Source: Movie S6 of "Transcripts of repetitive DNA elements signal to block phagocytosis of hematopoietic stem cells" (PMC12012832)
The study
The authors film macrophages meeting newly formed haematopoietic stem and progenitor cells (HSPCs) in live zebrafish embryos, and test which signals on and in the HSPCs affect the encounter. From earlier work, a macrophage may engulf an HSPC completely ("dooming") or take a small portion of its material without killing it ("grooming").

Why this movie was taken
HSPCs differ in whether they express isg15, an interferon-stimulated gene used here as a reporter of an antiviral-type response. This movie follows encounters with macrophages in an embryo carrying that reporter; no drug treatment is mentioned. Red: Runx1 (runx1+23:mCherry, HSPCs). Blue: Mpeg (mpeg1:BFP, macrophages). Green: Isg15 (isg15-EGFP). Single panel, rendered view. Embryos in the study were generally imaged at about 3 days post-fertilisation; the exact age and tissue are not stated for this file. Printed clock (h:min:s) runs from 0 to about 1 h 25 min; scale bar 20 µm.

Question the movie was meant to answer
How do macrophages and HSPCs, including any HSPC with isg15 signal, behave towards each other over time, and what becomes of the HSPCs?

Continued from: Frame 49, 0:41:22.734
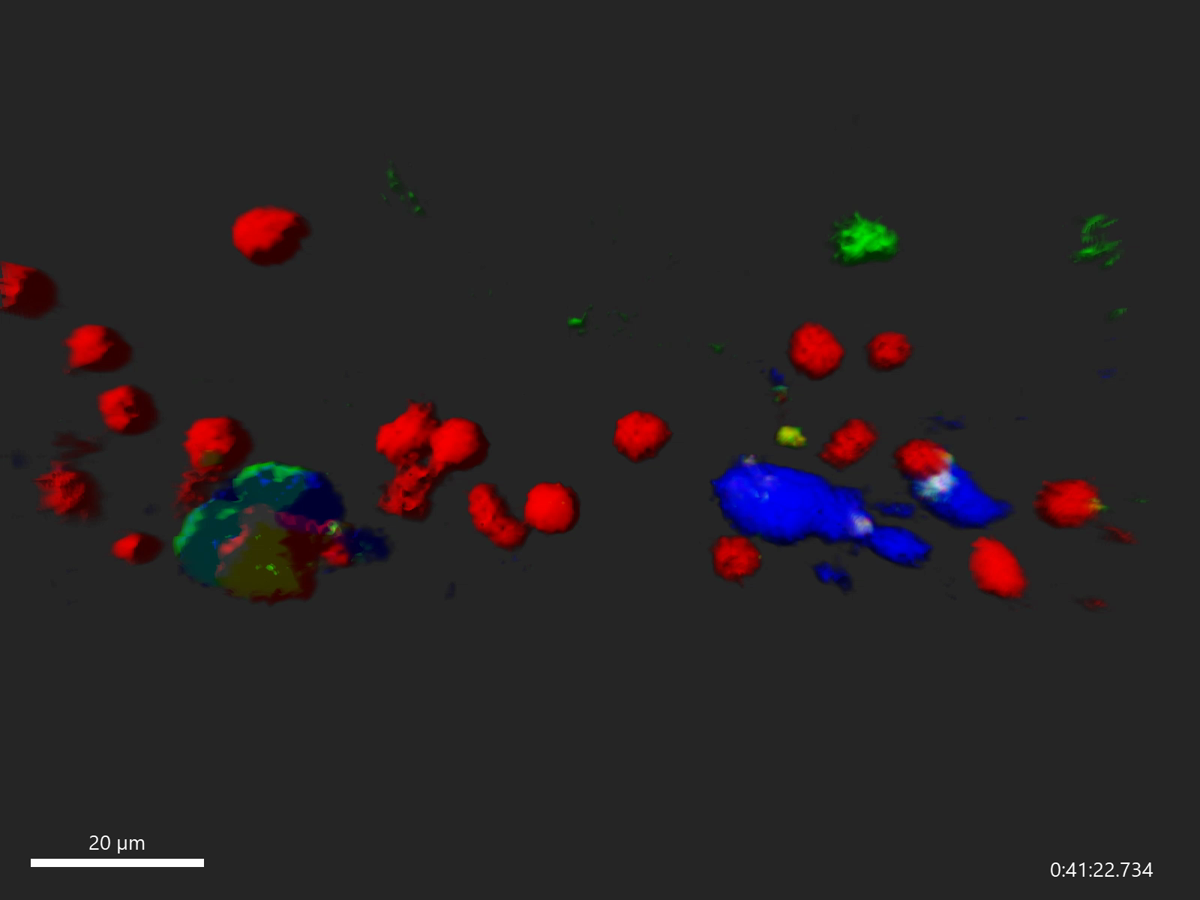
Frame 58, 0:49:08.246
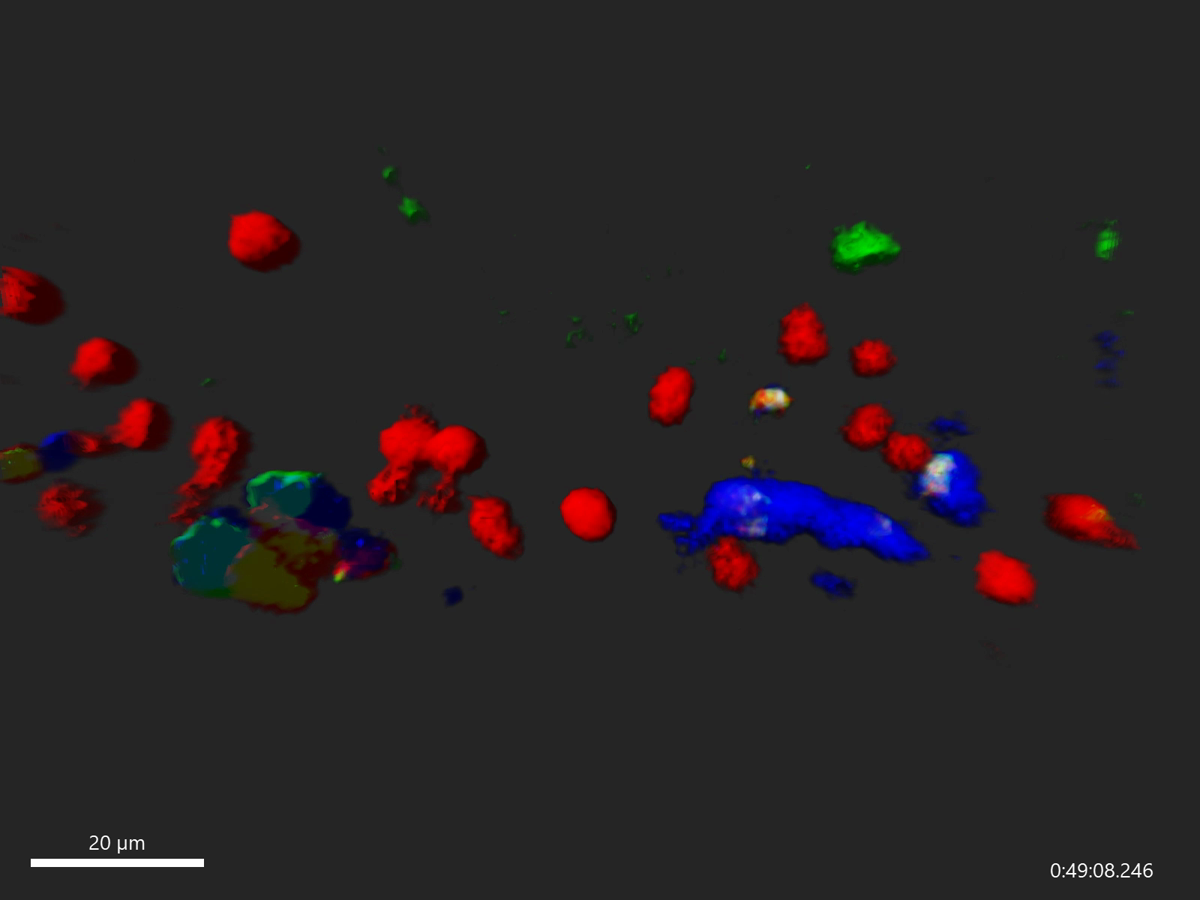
The second HSPC keeps only a narrow contact with its macrophage. It now sits whole at the macrophage's edge, touching a neighbouring HSPC, and the shared border has shortened from about 7 µm to about 2 µm, while the bright Runx1/isg15/Mpeg patch stays within the rounded-up macrophage. The patch is therefore macrophage cargo rather than simple overlap. It fits grooming, but older swallowed debris is equally possible because this HSPC shows no clear isg15 signal and has kept its size.

The macrophage with little isg15 signal stretches again, its thin neck thickening as fine processes emerge at the other end, probably renewed actin-driven probing. Its mixed specks regroup above the HSPC on its underside, which remains whole. Outside, the Runx1/isg15 debris has gathered with Mpeg-positive fragments into one compact particle, perhaps being collected by a process too thin to render.

The isg15-positive macrophage keeps its Runx1/isg15 body. Runx1 signal again lies within the small Mpeg-positive body beside it, reopening ingestion there. Late on, another Mpeg-positive cell appears between a Runx1/isg15 body and an HSPC with a tail reaching toward it, suggesting a new encounter.

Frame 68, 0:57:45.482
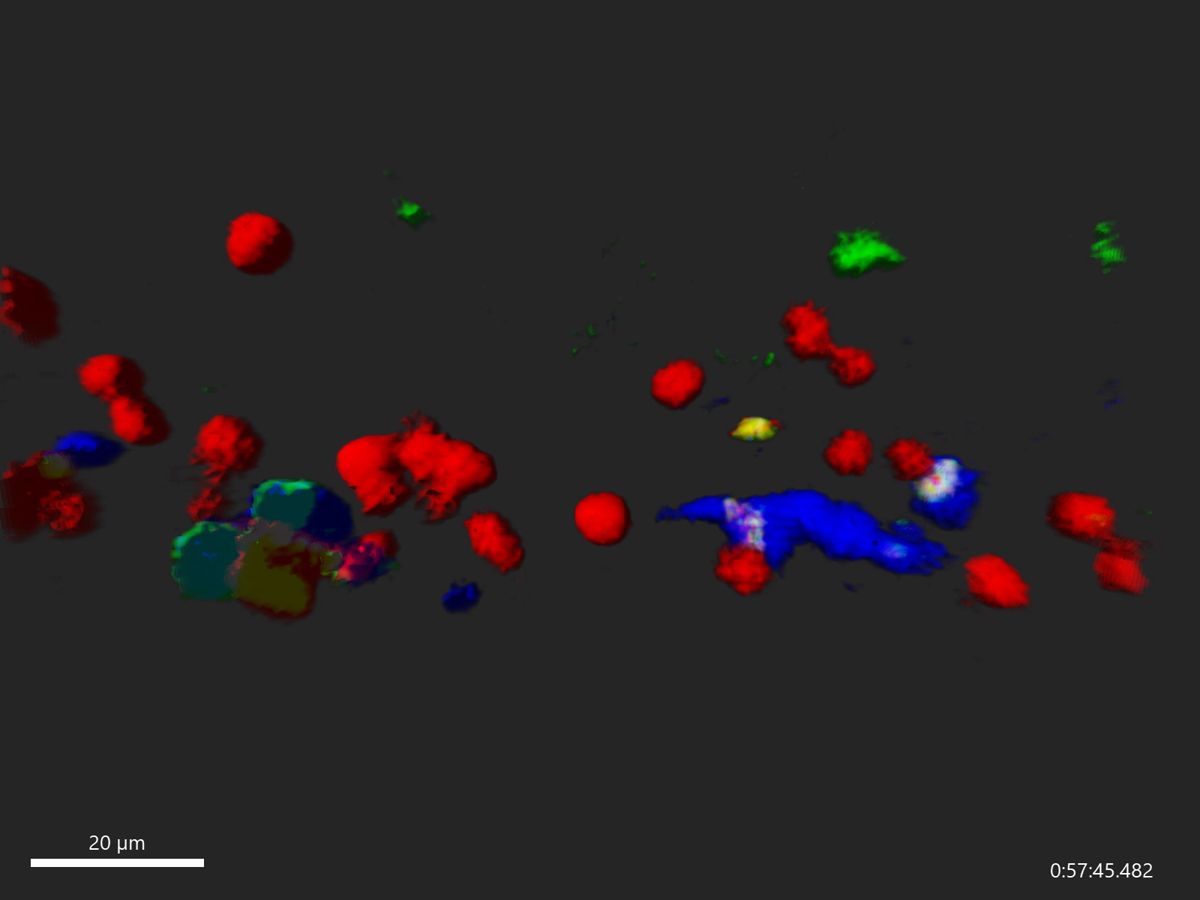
The macrophage with little isg15 signal is searching again while its older contacts persist. It sharpens one end into a long process that comes to about 1 µm from a round HSPC, then draws back to about 3 µm without capturing it, probably through actin-driven extension and partial retraction. Its scattered mixed specks gather into a bright column against the HSPC on its underside. That HSPC stays whole, and because the specks predate this rearrangement, moving cargo explains them better than a fresh bite, though grooming is possible. The outside debris loses its clear Mpeg signal but stays 5–7 µm from the macrophage and uncollected, weakening the idea of imminent collection.

The second HSPC rejoins its macrophage along a broader border beside the mixed patch, while its HSPC neighbour parts from it. The HSPC tail reaching toward the newer Mpeg-positive cell disappears, with no visible uptake. The isg15-positive macrophage's Runx1/isg15 body persists.

Elsewhere, HSPCs regroup: a cluster enlarges as a neighbour probably joins, and the elongated HSPC becomes two linked bodies, either dividing or meeting another cell.

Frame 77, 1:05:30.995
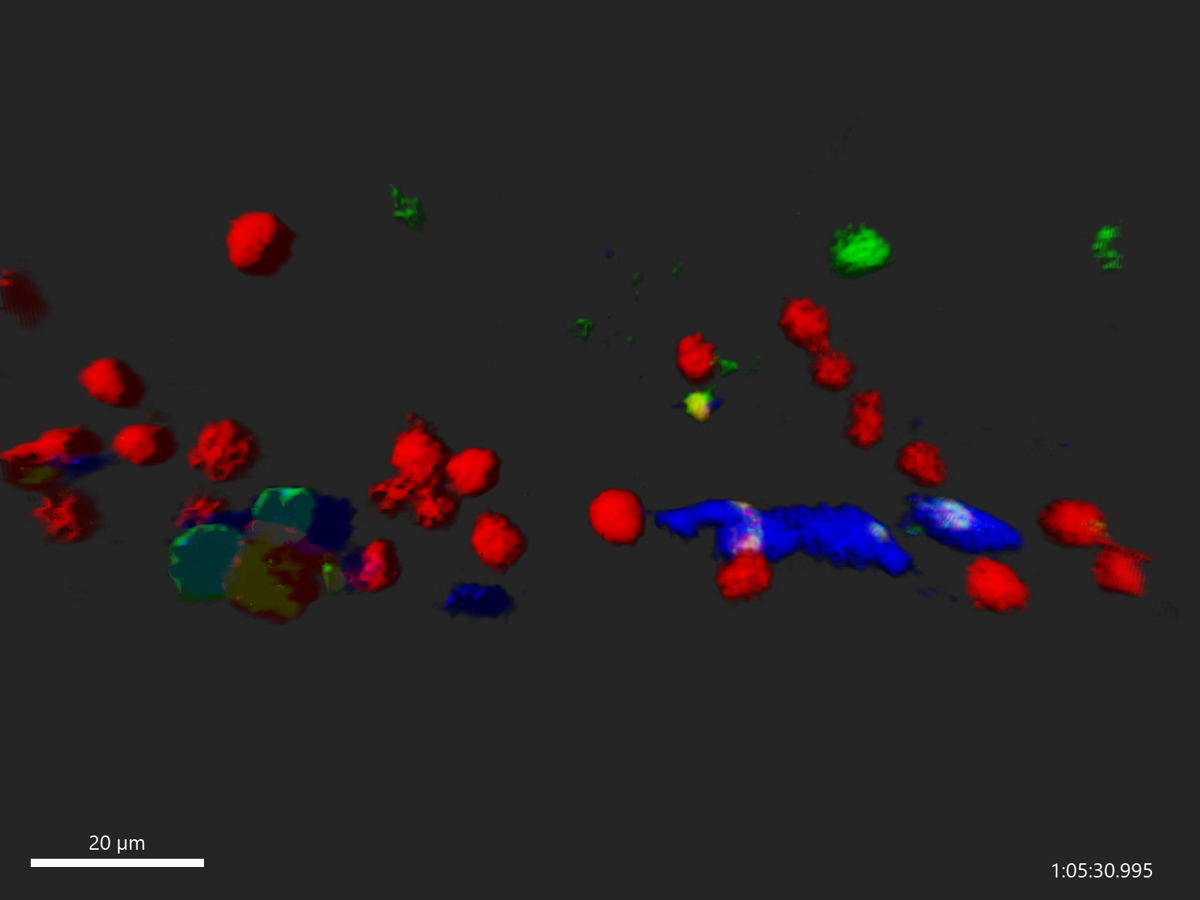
The second HSPC loses contact with its macrophage, which stretches from a round body into a smooth spindle and pulls away. The border thins at 1:02 and a gap of roughly 1 µm opens by 1:05, after about an hour of contact; the HSPC stays whole at its former size. So narrow a gap, seen at one view update, could close again. The Runx1/isg15/Mpeg patch travels with the macrophage and spreads along it, confirming retained cargo. Its source remains unknown, so grooming followed by parting is possible but unproven.

The macrophage with little isg15 signal keeps its mixed column against the intact HSPC on its underside, while its opposite process broadens and a faint tip just reaches the edge of the round HSPC, probably renewed probing. The Runx1/isg15 debris moves sideways away from this macrophage, reaches another HSPC, then separates slightly with a small Mpeg-positive fragment. This argues against its collection by the macrophage; a thin process from an unrendered cell could be moving it.

The isg15-positive macrophage retains its Runx1/isg15 body. The neighbouring Runx1-positive body is rounder, with Mpeg mostly along one side, favouring contact over ingestion. Elsewhere, the linked HSPC pair parts and touches again, and the HSPC cluster loosens, fitting shifting neighbours better than division.

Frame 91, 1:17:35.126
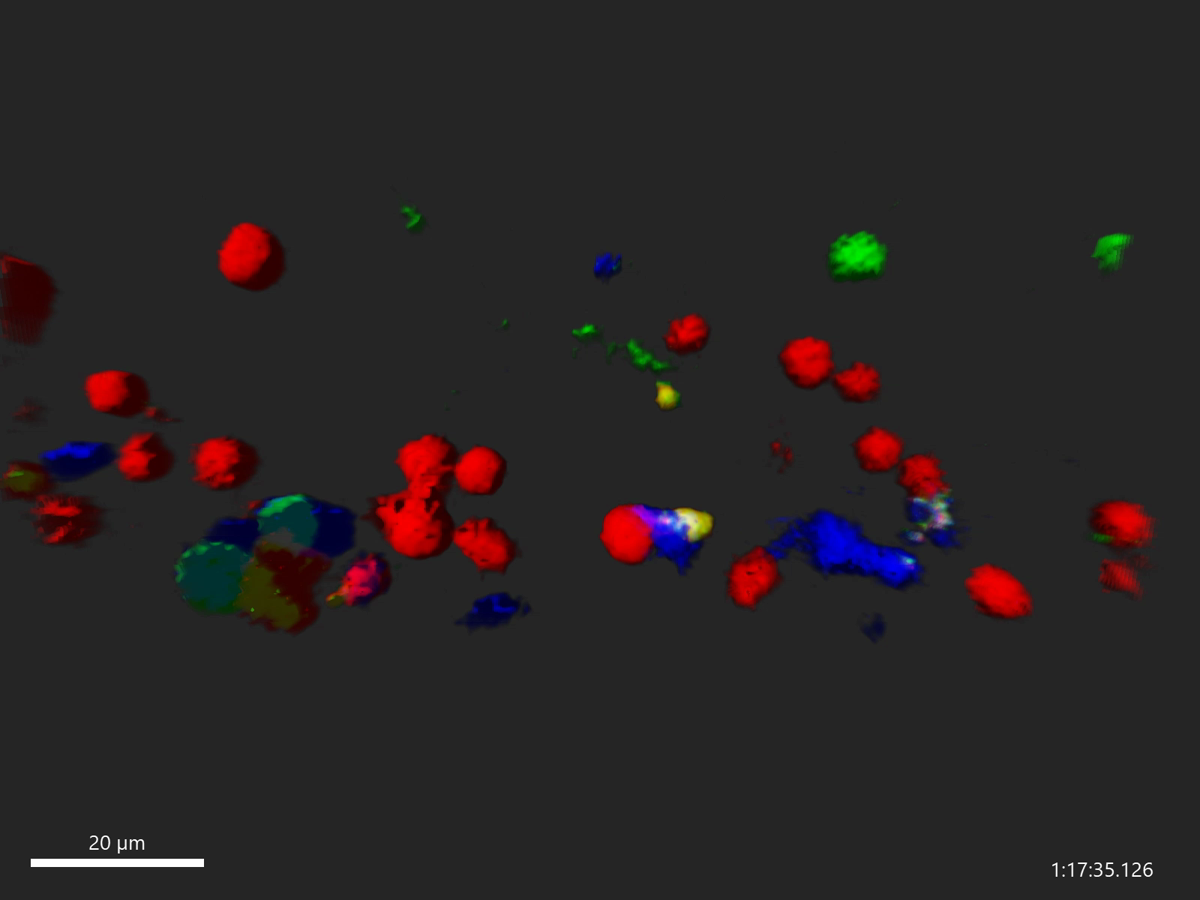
The second HSPC's macrophage returns to the same cell. By 1:10 its cargo-bearing end is against that HSPC again, and the contact continues to 1:18, so the parting at 1:05 was brief and this is a repeated encounter. The HSPC stays in place, whole and about 5 µm across.

The long macrophage with little isg15 signal draws its process slightly off the round HSPC, then touches it firmly at about 1:14. In the next view update it appears as two well-separated Mpeg-positive bodies. One caps the round HSPC, with Runx1–Mpeg overlap at the border, and carries nearly all the mixed cargo, now a Runx1/isg15-rich knob at its far end. The other draws back and keeps only a small speck. Two closely apposed cells may have parted, but one cell stretched over a bridge too faint to render fits about equally: the second HSPC's macrophage turns patchy in the same update, and the Mpeg area of this group falls by about a third while the HSPCs stay bright. The knob probably comes from the older cargo rather than a new bite, since the round HSPC is whole and lacks clear isg15 signal.

The HSPC on the underside has lost its contact with the cargo and stays whole, barely touching the retracted body. In the Runx1/isg15 body, isg15 has thinned to a little under half of the exposed face while Runx1 fills the rest. The outside debris remains uncollected.

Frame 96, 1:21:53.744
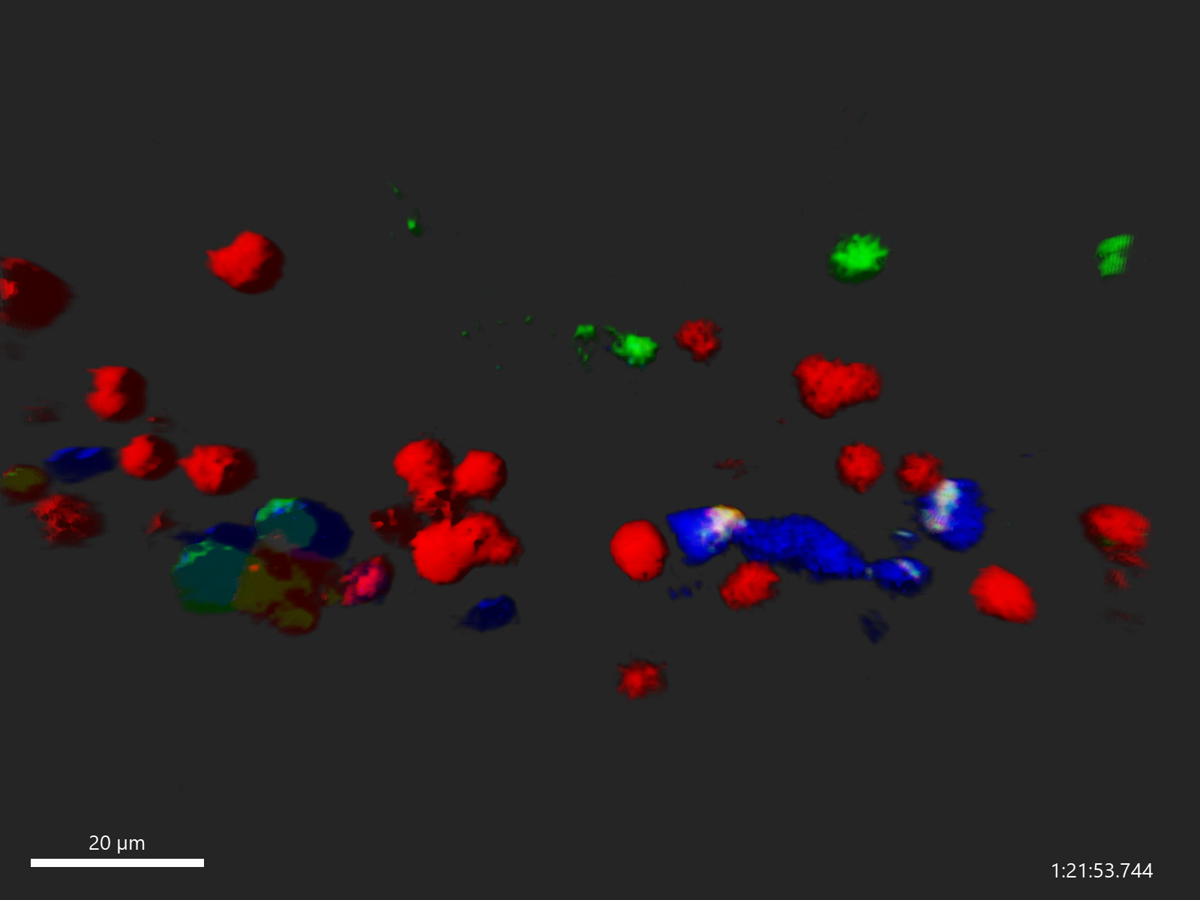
The cargo-bearing Mpeg-positive body comes off the round HSPC. In a single view update their overlap gives way to a gap of about 1 µm, and the HSPC is whole, so this contact has so far ended without dooming; one view cannot show whether it is lasting. The body keeps its Runx1/isg15 cargo, now a smaller patch more surrounded by Mpeg signal, so the cargo is probably being drawn inward rather than freshly bitten off.

The long macrophage is continuous with this body again, and the second HSPC's former patchy partner is once more a full, round macrophage. Because Mpeg signal recovers in both at once, the separation at 1:18 may have been partly a rendering loss across a thin bridge within one stretched cell; two macrophages re-meeting also remains possible. The opposite end narrows to a thin neck holding a small cargo-containing lobe. The rounded macrophage still presses its cargo-bearing side against the second HSPC, which stays whole.

The outside Runx1/isg15 particle is gone, leaving an isg15 clump nearby with little Runx1, so breakup, collection or drift out of view are all possible. The isg15-positive macrophage's Runx1/isg15 body persists, with isg15 over less than half of it.

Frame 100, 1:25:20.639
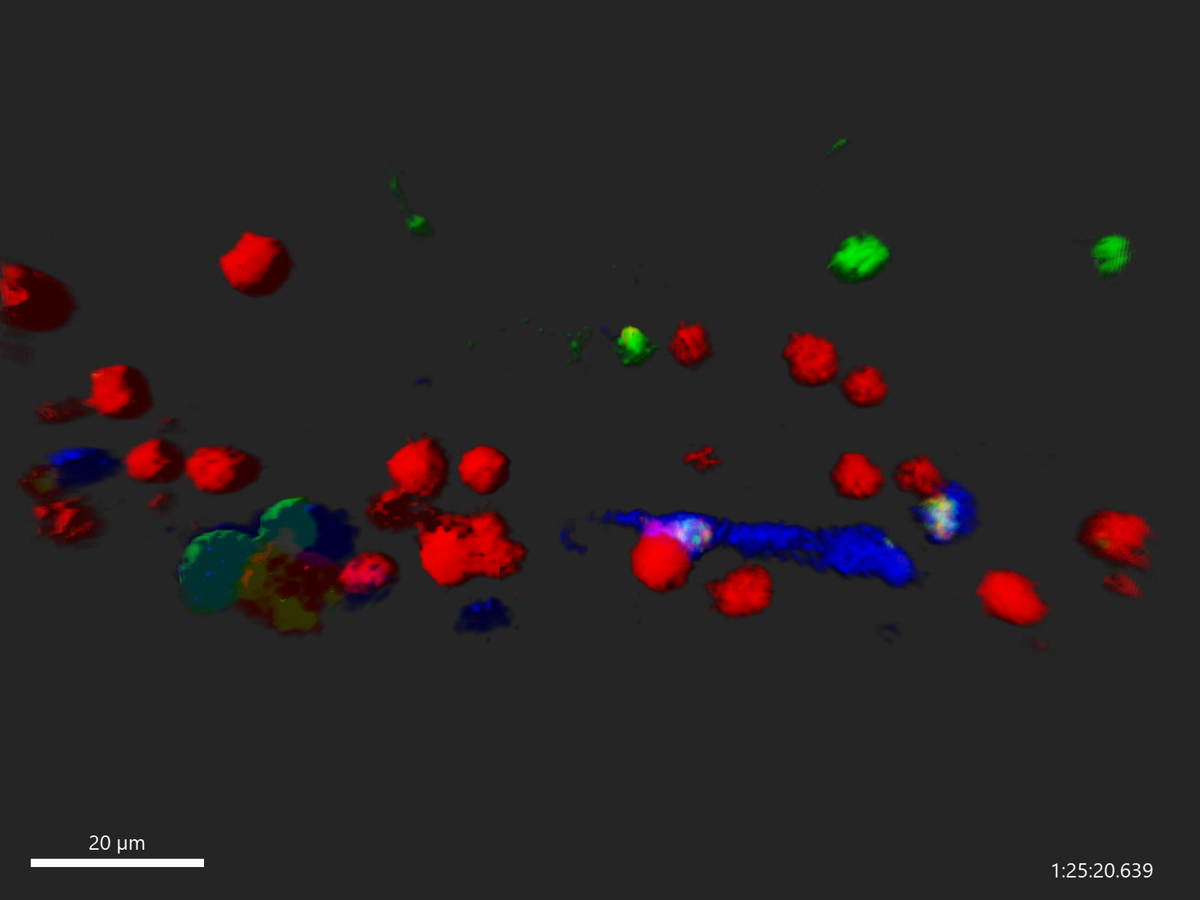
The cargo-bearing Mpeg-positive body re-engages the round HSPC. In one view update, it lies along the HSPC's upper side with Runx1–Mpeg overlap and sends a thin process past it, probably by actin-driven protrusion. The HSPC stays round, 6–7 µm across and mostly exposed, so grooming is possible but engulfment is unproven. Its Runx1/isg15 cargo is now more evenly mixed with Mpeg, fitting continued internalisation. The long macrophage stretches thin behind this body with almost no break between them and reabsorbs its necked lobe, which favours one extended cell, while the HSPC beneath separates intact. The second HSPC remains whole and still in contact with its macrophage.

The outside isg15 clump shows a Runx1-positive cap again, so that debris was probably not fully collected. Two unequal round HSPCs that had merged into one outline at 1:22 stand apart again in the same places as before, so they are neighbours rather than products of a recent division.

The Runx1/isg15 body ends with isg15 over about two-fifths of its exposed face, against about three-quarters at the start, while its Runx1 extent and the isg15 area of its Mpeg lobes hold. It may be losing EGFP, as in slow digestion, or the cut plane may have shifted. Overall, HSPCs without cell-wide isg15 signal were repeatedly contacted and left whole, with no complete engulfment demonstrated; the fate of isg15-positive HSPCs remains unresolved here.

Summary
Macrophages patrol the HSPC niche, hold HSPCs for minutes to about an hour, and leave them whole, sometimes returning to the same cell. The view updates only every 4 min or so, so shorter events are missed. At 0:00 a macrophage with little isg15 signal touched two HSPCs. The first was pulling free at 0:25 and clear by 0:28. The second, whose Mpeg lobe later looked like a separate macrophage, parted from it by only about 1 µm at 1:05, was touched again by 1:10 and was still in contact at 1:25. Its exposed Runx1 area stayed at 20–23 µm² from 0:25 on. Another HSPC, capped at 0:20, was free by 0:33. From about 0:53 the long macrophage probed a round HSPC, touched it firmly at 1:14, left it by about 1 µm at 1:22 and re-engaged it by 1:25. The changing processes fit actin-driven searching. The long macrophage seemed to split in two at 1:18, but Mpeg signal also weakened in its neighbour then and recovered in both, so one stretched cell or two apposed cells are possible.

Macrophages also carried material positive for both Runx1 and isg15. One speck appeared at 0:25, and a patch stayed with the second HSPC's macrophage when the two parted. These are probably remains of uptake, but their source was not seen. A strongly isg15-positive macrophage stayed against a large Runx1/isg15 body throughout. Within that body, isg15 fell from about three-quarters of the exposed face to about two-fifths, while Runx1 extent held.

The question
The movie answers this partly. HSPCs without cell-wide isg15 signal were contacted and left whole (0:28, 0:33), or parted and were met again (1:05 to 1:10, 1:22 to 1:25), and no complete dooming was shown. In earlier work, contacts lasted up to 45 minutes, and some HSPCs were groomed or doomed only after repeated contact (PMC9524573), so an encounter continuing at 1:25 is not a settled outcome. Grooming is possible, but no bite was seen leaving an HSPC, and the cargo's isg15 signal does not match the HSPCs being touched. The HSPC freed at 0:33 carries a small isg15-positive patch, which could be its own or attached debris. For isg15-positive HSPCs the answer is unclear. The main candidate is the Runx1/isg15 body, already beside its macrophage at 0:00. In the cut plane Mpeg borders only part of it and its lower edge is free, which does not favour full enclosure, but the missing volume hides the rest and whether it is a living cell. The movie cannot show that isg15 changes the outcome.

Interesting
1. Macrophage cargo is rich in isg15 signal although the HSPCs being touched mostly lack it (0:41, 1:05, 1:25). Macrophages may preferentially take isg15-positive HSPCs, or their own reporter may contribute. Confidence is moderate for the pattern and low for the cause. Photoconverting single HSPCs, or restricting the isg15 reporter to HSPCs, would trace the source.

2. The Runx1/isg15 body spans roughly 11–15 µm, about twice a typical HSPC, and loses isg15 from one end inward from about 0:20. The isg15-positive Mpeg lobes beside it keep their area, so bleaching alone is unlikely. EGFP dims in acid, and red-only signal marks acidic compartments in tandem EGFP and red reporters (PMC4207750), so partial acidification or digestion fits; so would two cells differing in isg15, or a shift in the cut plane. Confidence is moderate for the change and low for the cause. A deeper stack with membrane and pH markers would test this.

3. An isg15-positive body without clear Runx1 or Mpeg signal becomes rounder and more compact above the HSPCs (0:00 to 1:25) while its area stays near 30–36 µm² for most of the movie. Large isg15-bright cells that show neither other marker also appear in the DMSO control movie (Movie S7). They may be another interferon-responsive cell type; drift into the volume could also explain the rounding. Confidence is low to moderate. Endothelial, stromal and neutrophil markers would identify them.

